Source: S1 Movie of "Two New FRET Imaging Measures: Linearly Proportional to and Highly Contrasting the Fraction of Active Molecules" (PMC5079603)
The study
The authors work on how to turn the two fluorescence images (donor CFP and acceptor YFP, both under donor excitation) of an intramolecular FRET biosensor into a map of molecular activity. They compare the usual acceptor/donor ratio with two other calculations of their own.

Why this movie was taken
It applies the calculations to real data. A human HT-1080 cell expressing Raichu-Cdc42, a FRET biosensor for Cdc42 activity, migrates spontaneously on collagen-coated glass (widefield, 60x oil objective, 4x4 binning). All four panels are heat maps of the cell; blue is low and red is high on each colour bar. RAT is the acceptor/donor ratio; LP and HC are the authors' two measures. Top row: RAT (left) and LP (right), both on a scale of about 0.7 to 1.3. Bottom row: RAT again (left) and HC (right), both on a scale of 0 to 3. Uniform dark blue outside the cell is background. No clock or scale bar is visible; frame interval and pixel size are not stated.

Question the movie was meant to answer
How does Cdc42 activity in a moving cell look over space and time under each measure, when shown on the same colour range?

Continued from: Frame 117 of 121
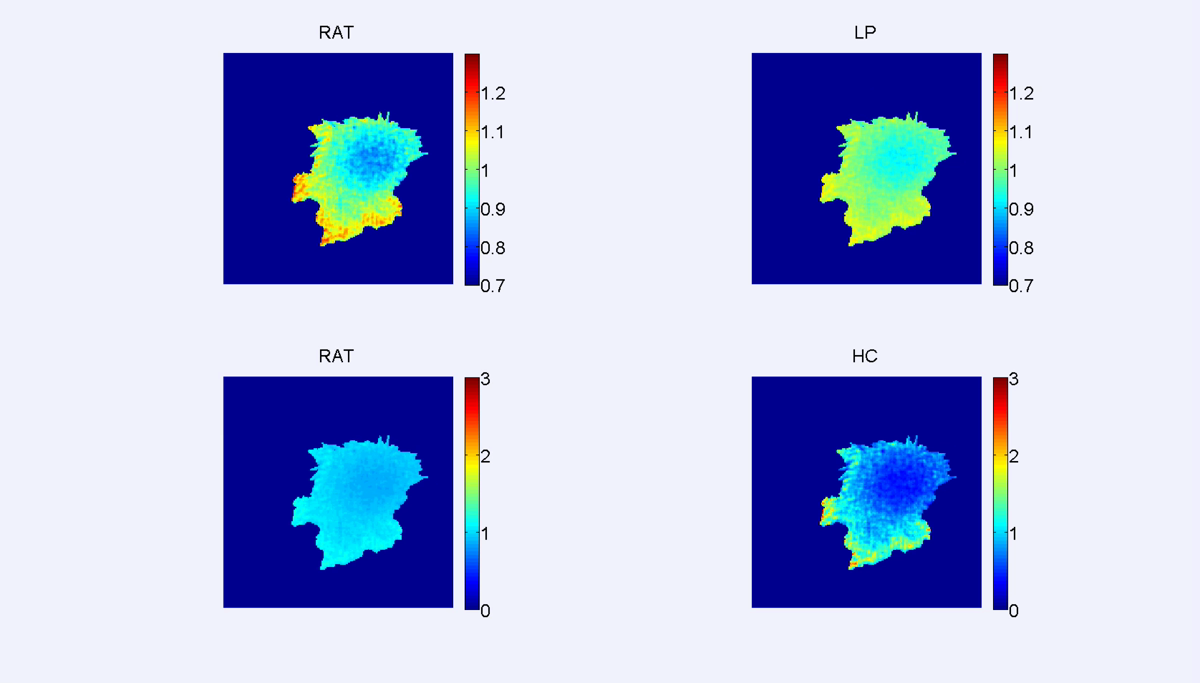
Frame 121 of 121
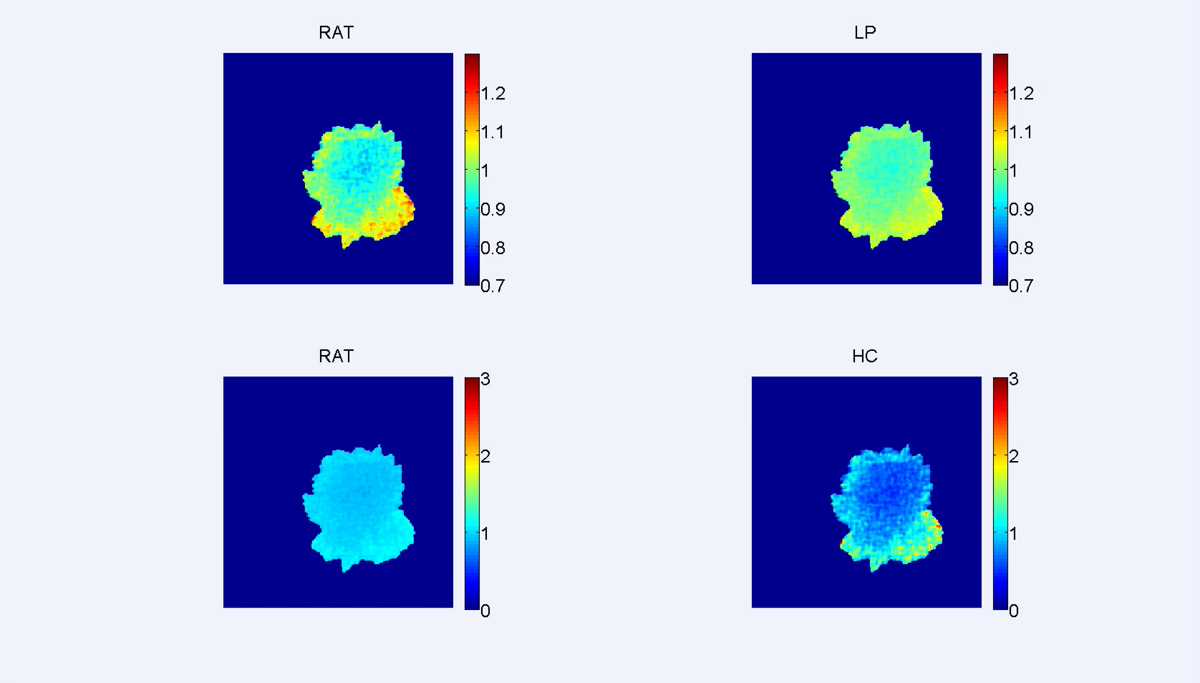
The cell ends the movie compact, with its Cdc42-active front narrowing toward one corner as the rest of its margin is pulled in. That corner swells steadily into a rounded lobe at RAT about 1.1-1.15, while the pointed far side of the same lamella draws back, leaving a short spike. Activity is therefore shifting sideways within one front, probably as GEFs redistribute.

The bright foot does not become a new front, so my suggestion that such patches seed protrusion holds only sometimes. Its advance stops and its RAT falls from about 1.15 to 1.1 with its tip nearly in place, then reaches 1.0 as it withdraws, one last fall-then-withdraw sequence.

The spiky rear retracts quickest at first, then smooths and stops. The central low recovers from about 0.85 to 0.9, again suggesting that it deepens during rear collapse, although changing cell thickness may contribute. HC isolates the final lobe most clearly; LP shows it faintly. Repeated reversals suggest unstable, competing fronts rather than fixed polarity.

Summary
This HT-1080 cell moves by repeatedly building, turning and abandoning Cdc42-active fronts. GEFs load Cdc42 with GTP and GAPs switch it off; Raichu-Cdc42 reports that balance, and active Cdc42 is known to promote actin assembly. Activity stays high at one or more margins and low over the body (RAT about 0.8-0.95), probably around the nucleus. The fronts weaken with time: the brightest few percent of the cell falls from about 1.2 early to 1.13 late, with a brighter episode near frame 101, while the body low hardly changes.

Several fronts compete early (frames 1-30), before the cell forms a fan opposite a narrow rear (by 39) and pulls that rear in (41). A wedge broadens into a continuous front by 57, then yields to a flank lobe (60-64). Polarity reverses by 74, again by 83, and once more by 117 after the front swings around the body (87-111). The cell ends compact, with one active corner (121). The reversals largely cancel: its centre travels about four cell diameters but ends only 0.6 diameter from its start.

Edges usually slow or stall, then lose activity, then withdraw; new fronts brighten before, during or just after they start to move. The reversals suggest fronts competing for shared regulators, though none is imaged, nor are actin, myosin or adhesions.

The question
The movie answers this clearly for appearance, but only partly for what the values mean. All measures place high activity at the same margins and low activity over the body, and follow the same reversals (frames 1, 30, 57, 83, 121); within a frame LP tracks RAT almost perfectly (correlation about 0.99) and HC nearly so (about 0.96). On the 0.7-1.3 scale, RAT shows strong gradients while LP compresses them to about 0.9-1.1. On the 0-3 scale, RAT looks nearly uniform, whereas HC runs from about 0.3 in the deepest rear to 2.5 or more at early fronts (about 1.7 at late ones) and separates fronts from body best, with graininess. LP and HC never share a scale. Without known Cdc42 activity, greater contrast does not show greater accuracy. Dim, thin edges are where ratio images are known to produce false gradients [PMC8418531], which could exaggerate HC peaks.

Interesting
1. In all fifteen withdrawing edges followed, activity fell one to five frames before the tip came in (for example around 30, 41, 64, 101, 121). In most, though, outward growth had already slowed or stopped by then, and over the whole margin RAT follows edge speed by about one frame. Lost Cdc42 may let contractility win, or stalling may lower Cdc42. I am confident that the fall precedes withdrawal, moderately confident that slowing comes first, and not confident of cause: part of the lag could reflect an edge's changing distance from the low body. Other HT-1080 cells with this probe also show movement leading Cdc42 by 30-60 s, which was explained by edges responding to the rate of Cdc42 change [PMC4669460]; stimulated fibroblasts keep Cdc42 active while retracting [PMC4766498]. Local optogenetic inactivation of Cdc42, with and without myosin inhibition, would test cause.

2. Activity sometimes spreads sideways or builds up before an edge moves out (51-57, 64-74, 73-83, 88-98), and a bright knob preceded one reversal (74-83). This may mark local GEF priming, with moderate confidence, because other edges brightened only as they advanced (33-39, 46-52) and the foot at 117 failed by 121. Imaging GEFs with actin, and activating Cdc42 locally, would test it.

3. Deep rear lows near 0.75-0.8 appear transiently around rear collapse (10, 20-23, 41, 57) and fade afterward (60). They may reflect local GAP action, but confidence is low because thickness, dim pixels or background could contribute. A binding-dead Raichu control, a volume marker and confocal imaging would distinguish these.

4. The late weakening of fronts could be acceptor bleaching, but that alone should lower the body too, and the body low barely changes. Real loss of peripheral Cdc42 activity is possible, with low confidence; direct acceptor images would decide.

